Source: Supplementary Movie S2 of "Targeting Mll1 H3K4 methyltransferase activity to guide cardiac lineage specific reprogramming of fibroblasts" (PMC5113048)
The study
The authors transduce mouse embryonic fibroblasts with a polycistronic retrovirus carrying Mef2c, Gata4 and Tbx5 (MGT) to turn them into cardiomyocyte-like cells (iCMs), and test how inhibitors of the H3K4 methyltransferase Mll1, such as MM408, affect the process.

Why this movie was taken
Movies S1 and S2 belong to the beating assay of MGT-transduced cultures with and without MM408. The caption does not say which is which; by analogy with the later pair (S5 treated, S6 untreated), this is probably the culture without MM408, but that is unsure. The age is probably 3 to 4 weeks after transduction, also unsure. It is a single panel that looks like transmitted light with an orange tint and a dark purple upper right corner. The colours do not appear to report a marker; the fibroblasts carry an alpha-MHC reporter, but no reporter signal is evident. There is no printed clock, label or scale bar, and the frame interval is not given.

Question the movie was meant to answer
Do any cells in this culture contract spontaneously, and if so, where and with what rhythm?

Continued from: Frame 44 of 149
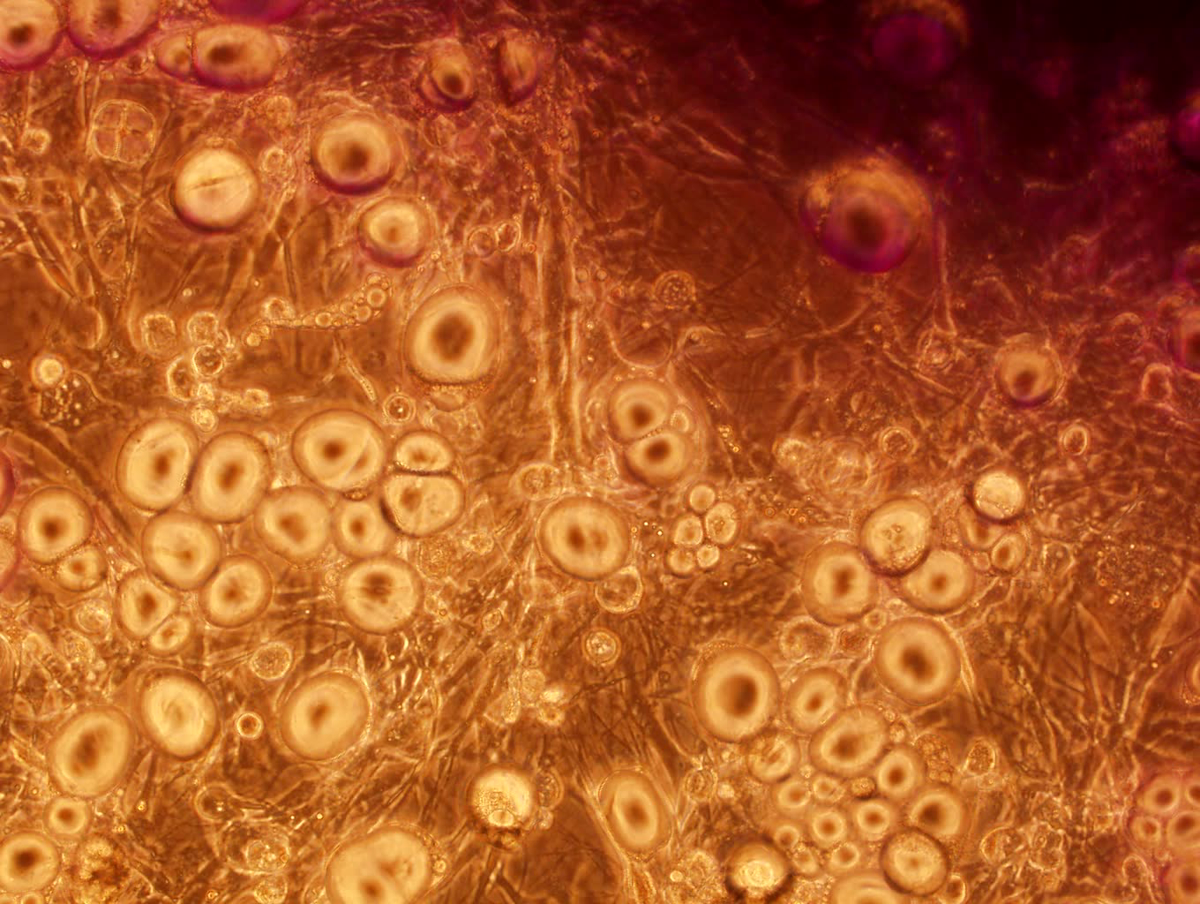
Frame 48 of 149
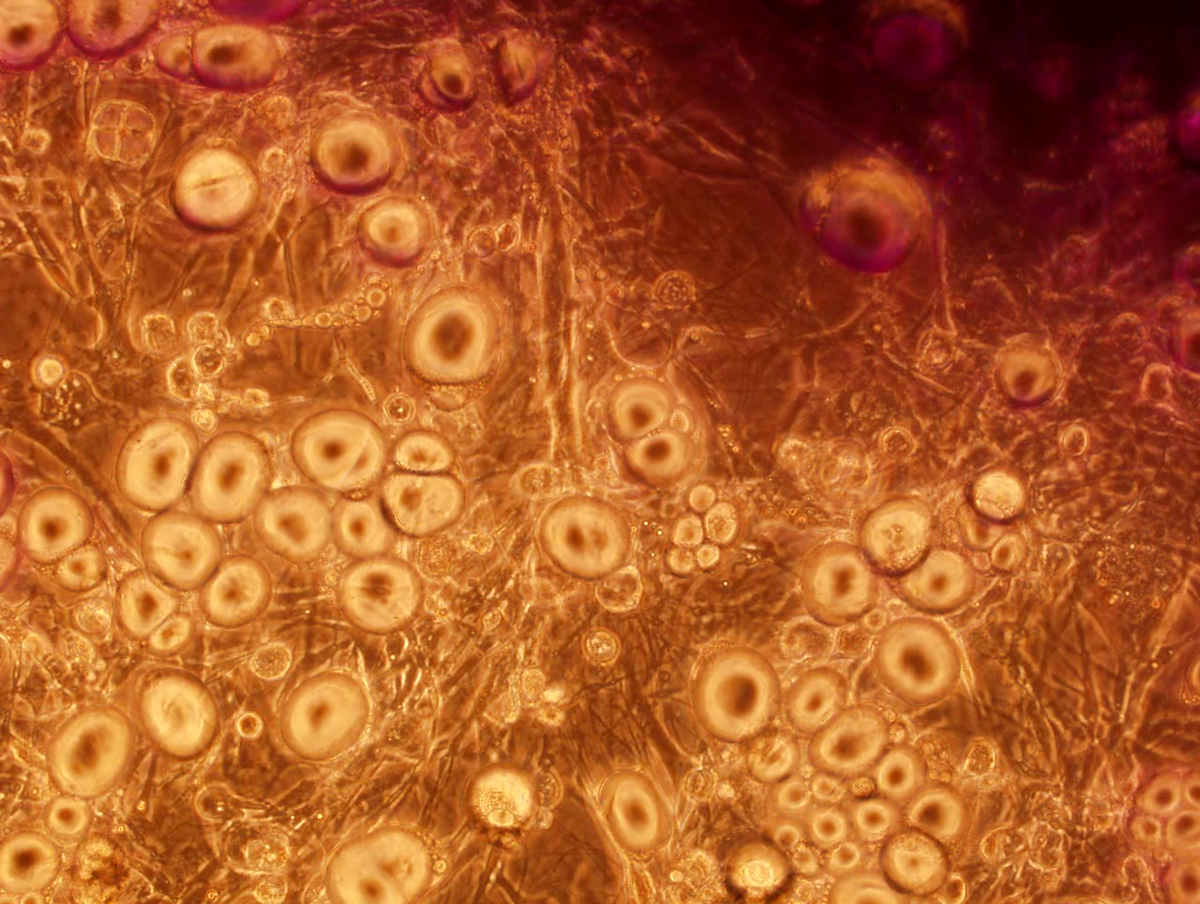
The cells along the strand bundle probably keep beating through this interval, although the frames catch only traces. At frame 45, and a little more clearly at 48, the droplet with two dark centres, the strands and the paired droplets all shift very slightly in the direction of a stroke, by less than half a percent of the droplet's width, and return by the next frame. To the eye the droplet keeps its left-dominant, relaxed look.

These traces are again three frames apart, but the first comes four frames after the stroke at 41. A beat that came slightly late would do this: the exposure at 44 would fall just before the contraction and that at 45 on its relaxing tail. A pause followed by very weak beats is possible, yet the resumption on nearly the same cycle favours steady firing with small shifts in timing. In cardiomyocytes such jitter reflects variation in how fast the membrane drifts to threshold or stores refill; nothing here separates these.

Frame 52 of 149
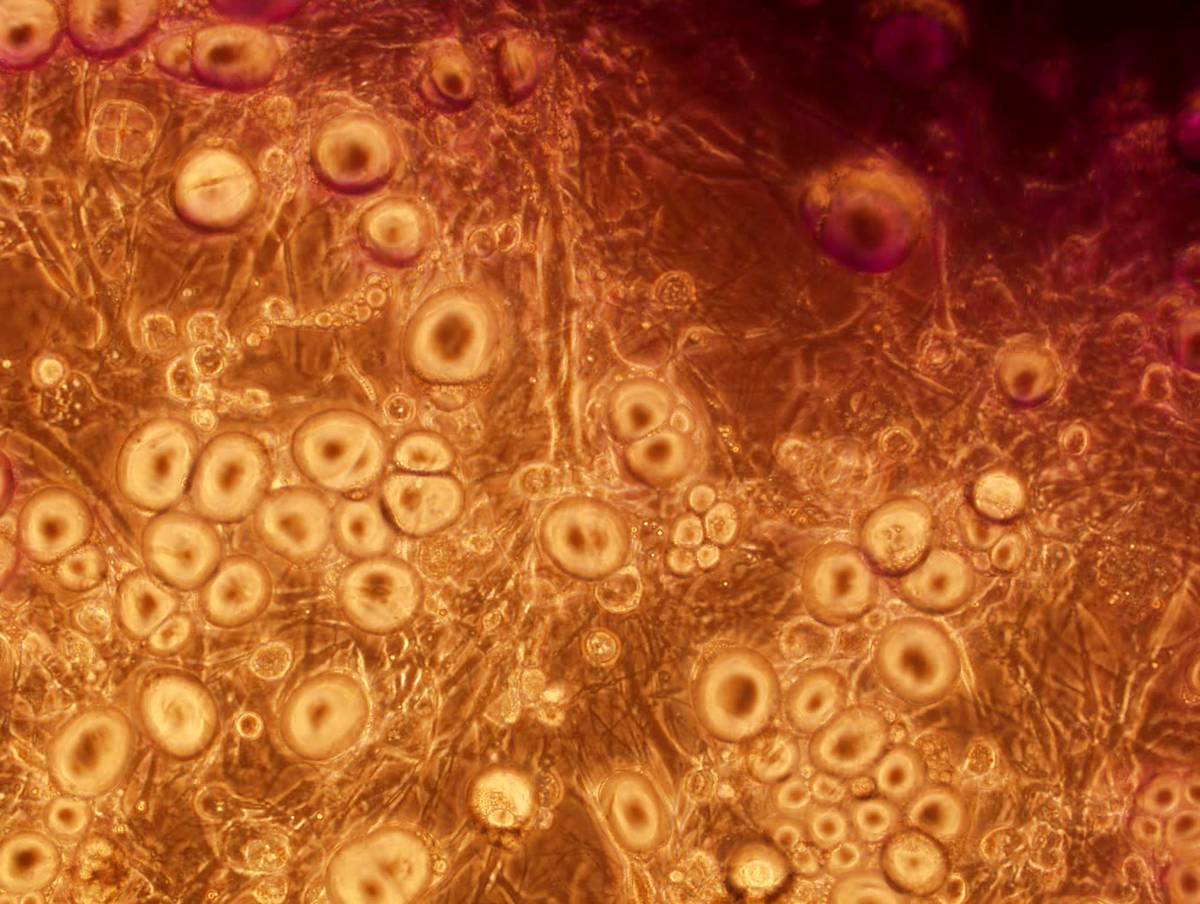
The cells along the strand bundle make one more slight stroke, at frame 51, and are at rest in the other frames here. The droplet with two dark centres moves toward the strands by about half a percent of its width, the strands and paired droplets move with it, and all return at 52. The shift is slightly larger than at 48, keeping the same three-frame spacing.

Slow growth of the recorded stroke from one beat to the next is what a brief twitch would give if each beat came a little later relative to the exposure, so that the frame caught it progressively nearer its peak. Real recovery of force after a pause, as calcium stores refill, would look similar. The large dim droplet keeps its position, so the pull still fades toward the dark corner. The cells have not lost contractility, and 'rest' here describes what the exposures catch more than what the cells do.

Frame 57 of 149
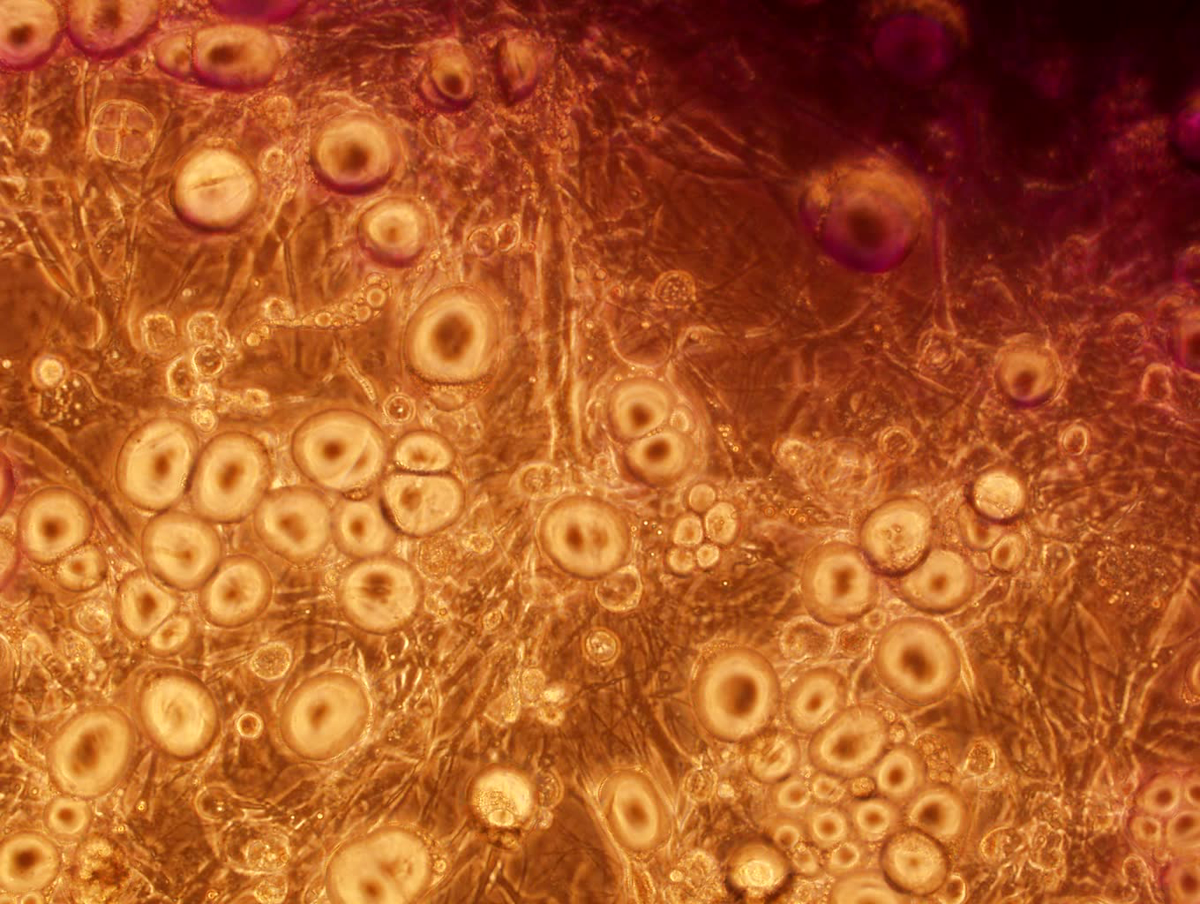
The cells along the strand bundle go on contracting on the same cycle, with small strokes at frames 54 and 57. The droplet with two dark centres shifts toward the strands by about 0.7% and then 0.9% of its width, and is back at 55; the strands and the paired droplets move together with it. The recorded strokes have grown a little at every beat since 45, with no change in spacing, which suits exposures creeping toward the peak of a regular brief twitch.

The thin cell sheet between the bundle and the large dim droplet shows more fine granularity. This comes with a broad out-of-focus shadow, probably floating material, that passes across it, so it is neither a contraction nor a calcium-driven change. No second site beats on a rhythm of its own; the tissue that moves does so at the same frames as the bundle.

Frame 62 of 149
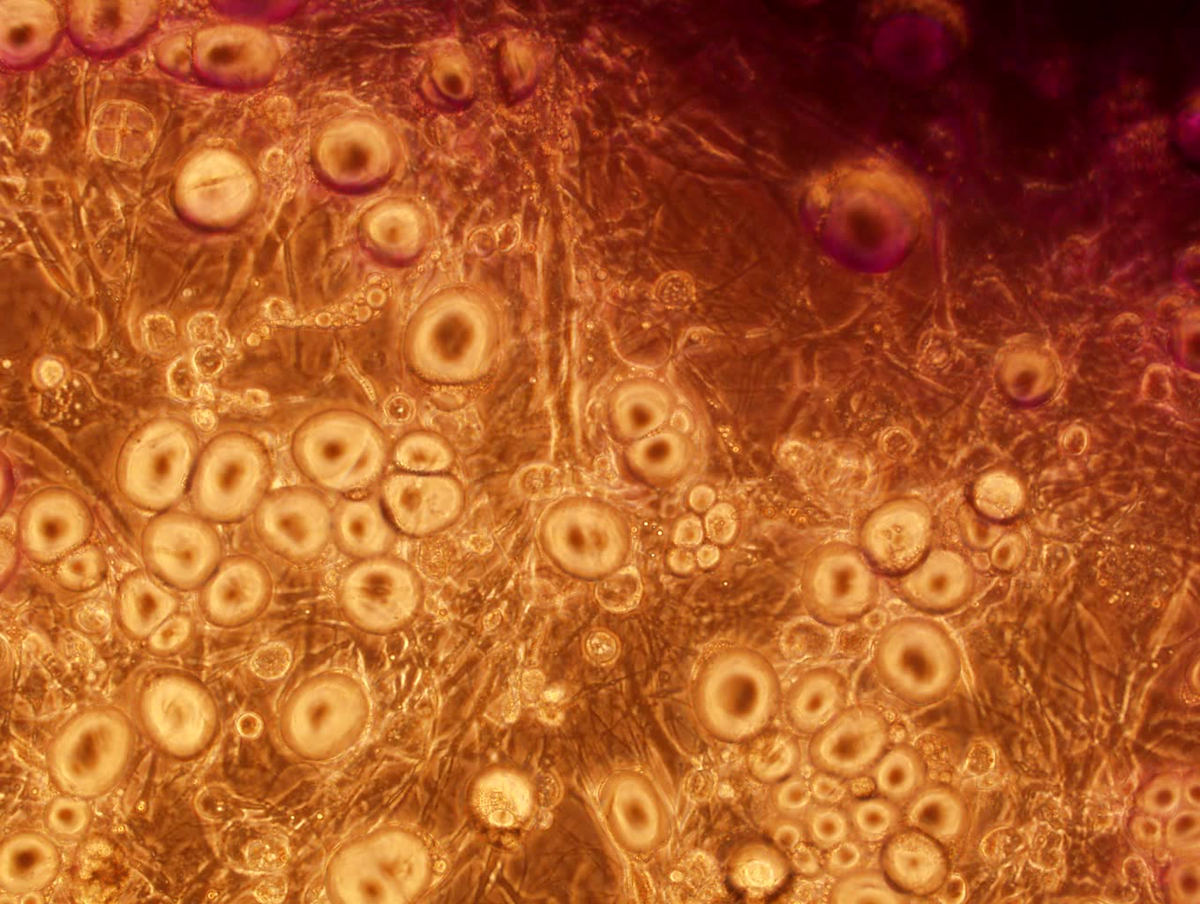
The cells along the strand bundle contract again at frame 60, more visibly than at the preceding beats. The droplet with two dark centres moves toward the strands by just over 1% of its width, the paired droplets and small cluster follow by a smaller amount, and all have returned by 61. At 58, 59, 61 and 62 the site is at rest.

The three-frame cycle has therefore continued since 45, with strokes that grow steadily. In immature cardiomyocytes the force of successive beats can rise as stores fill, but gradually shifting timing between twitch and exposure explains the same growth with no change in the cells. On the far side of the thin cell sheet, the process running down to the small round cell beneath the large dim droplet keeps its length and angle, so little of the force reaches it. A stroke at 63, larger still, would support the timing explanation.

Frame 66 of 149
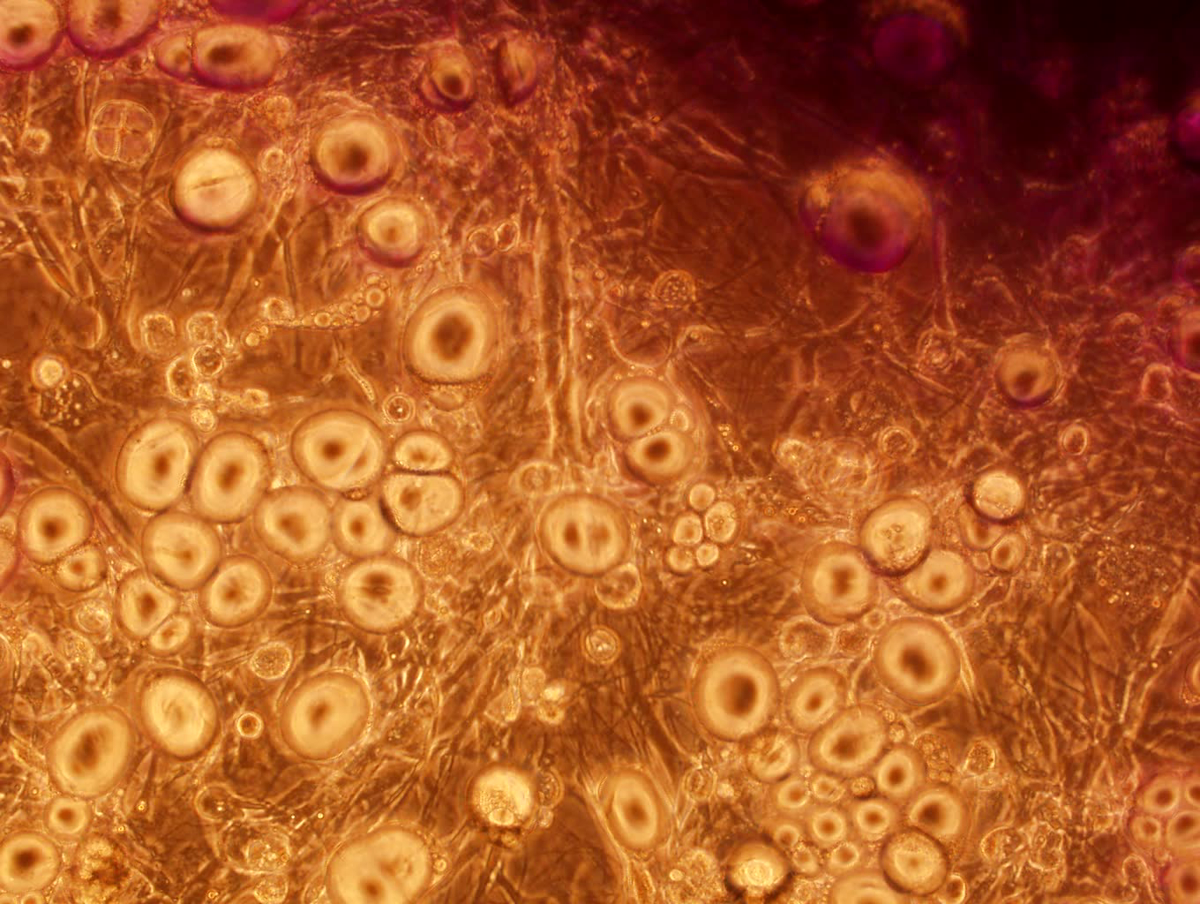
The cells along the strand bundle now show strong contractions, at frames 63 and 66, on the same three-frame cycle as the weaker strokes before them. At 63 the droplet with two dark centres is drawn toward the strands by about 3% of its width and its centres even out. It recoils to its left-dominant state by 64, rests through 65, and is pulled slightly farther at 66. The strands and small ring-shaped cell shift with it, and the paired droplets and small cluster move about half as far.

The jump in size from 60 to 63 comes without a change in rhythm. That favours a steady, pacemaker-like beat whose brief twitch is now caught near its peak, over a burst of firing that has just begun. True variation in force remains possible. Excitation and calcium release probably drive each cycle, but neither is imaged, and the force-generating cell within the bundle cannot be picked out.

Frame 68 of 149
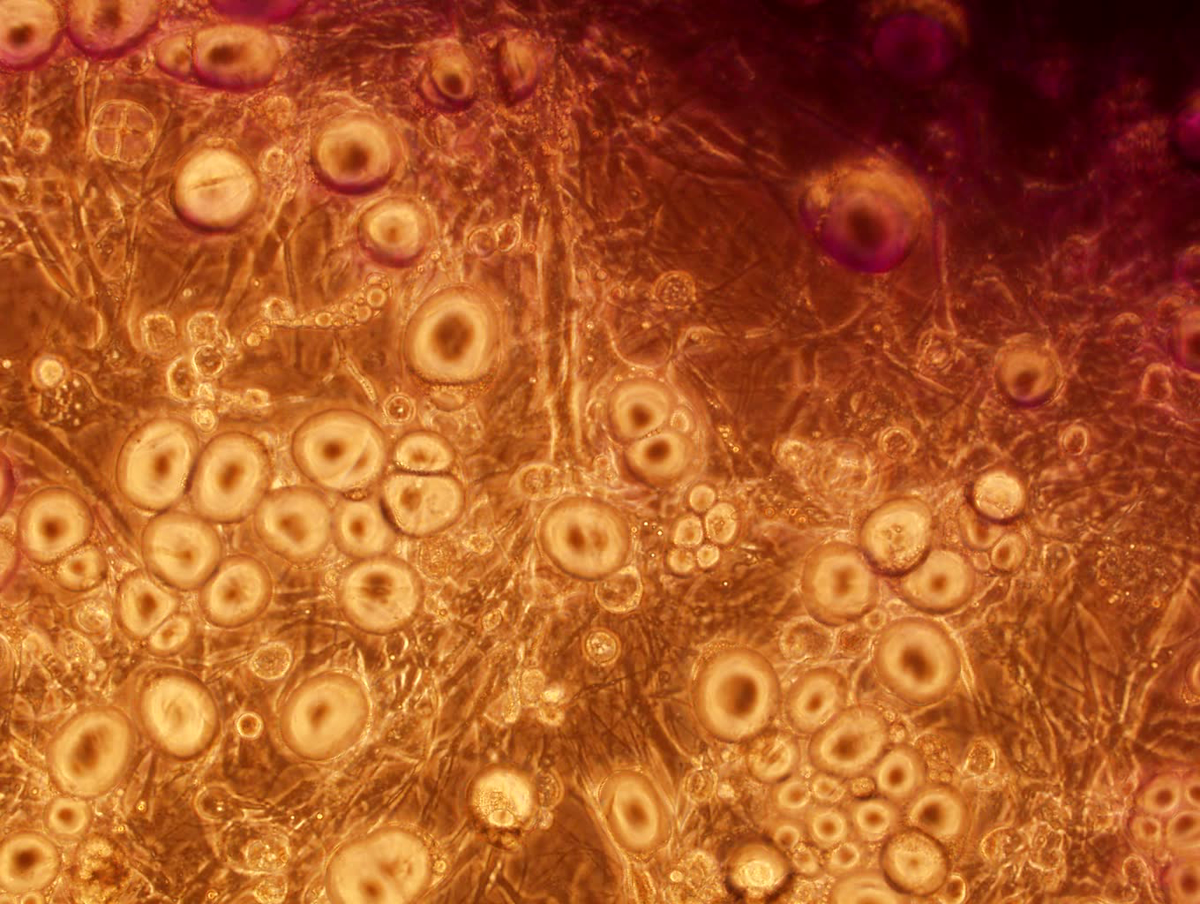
The contracting cells along the strand bundle relax after the stroke at 66 and then rest. The droplet with two dark centres moves back away from the strands by 67, its left centre becomes dominant again, and it holds that position through 68. About 97% of the displacement is gone within one frame. In cardiomyocytes this would reflect calcium being cleared, myosin releasing actin and the stretched surroundings springing back; here only the recoil is visible.

The tiny granules between this droplet and the small droplet cluster, faint at 66, become distinct again with the recoil, and the paired droplets and the cluster return as well, from shifts about half as large. The pull therefore probably tilts or lifts the mat locally as well as drawing it sideways, which would explain why the droplet's refraction reports a beat so clearly.

One relaxed frame at 67 and another at 68 repeat the pattern seen between all the earlier strokes, so a stroke is due at 69.

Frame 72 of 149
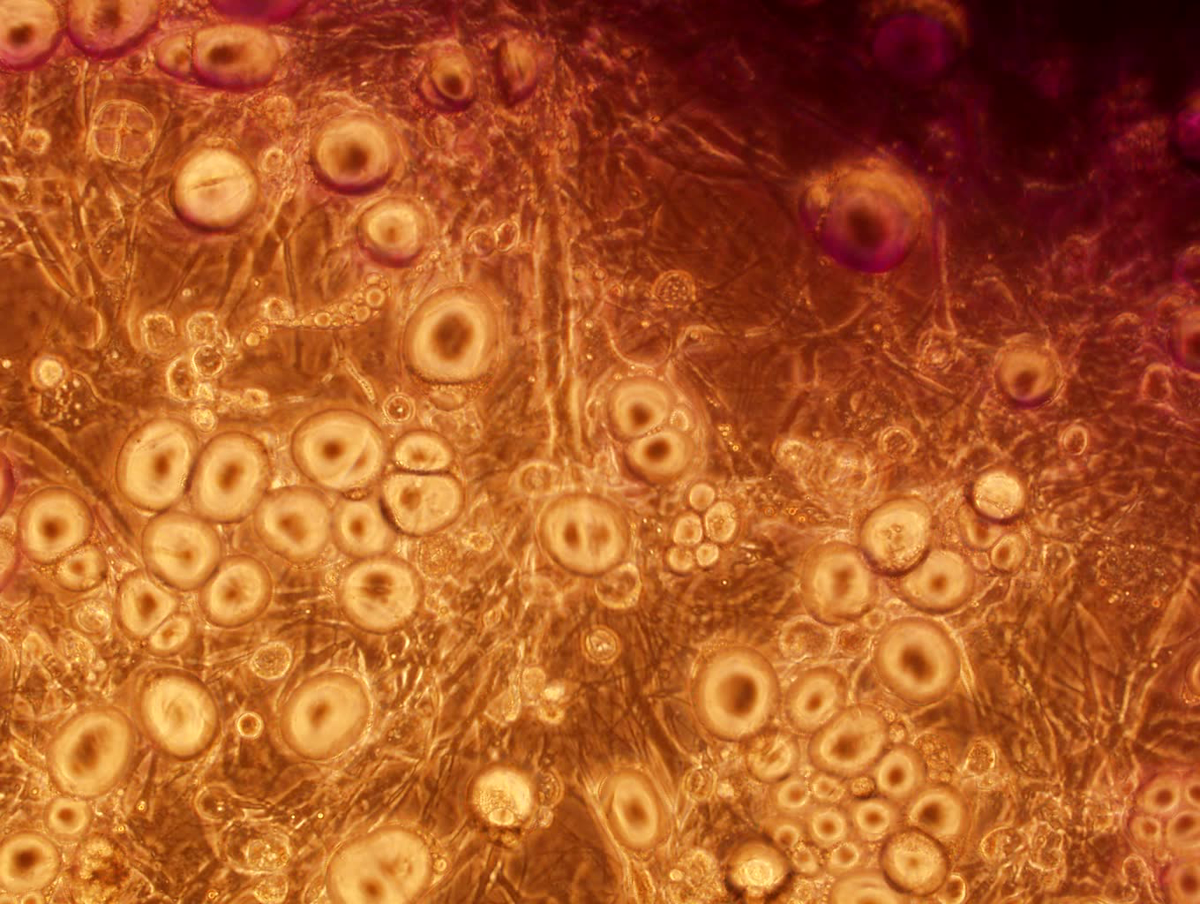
The iCM-like cells along the strand bundle contract twice more, at 69 and 72, with rest between. At 69 the droplet with two dark centres is drawn toward the strands by about 4% of its width, the largest pull so far, and its centres even out; it recoils to its left-dominant state at 70, rests through 71, and is pulled again, somewhat less, at 72. The stroke due at 69 has thus arrived on time, which strengthens the case for a regular spontaneous cycle, probably repeated depolarisation and calcium release, though neither is imaged.

The pull extends well beyond the bundle. The paired droplets move about half as far, and droplets at the bundle's upper end move toward its middle, while the large dim droplet near the dark corner moves only a trace. All move at the same frames and more weakly with distance. This shows force carried passively through the mat rather than a second site with its own rhythm, although neighbours firing in step with the bundle cannot be excluded.

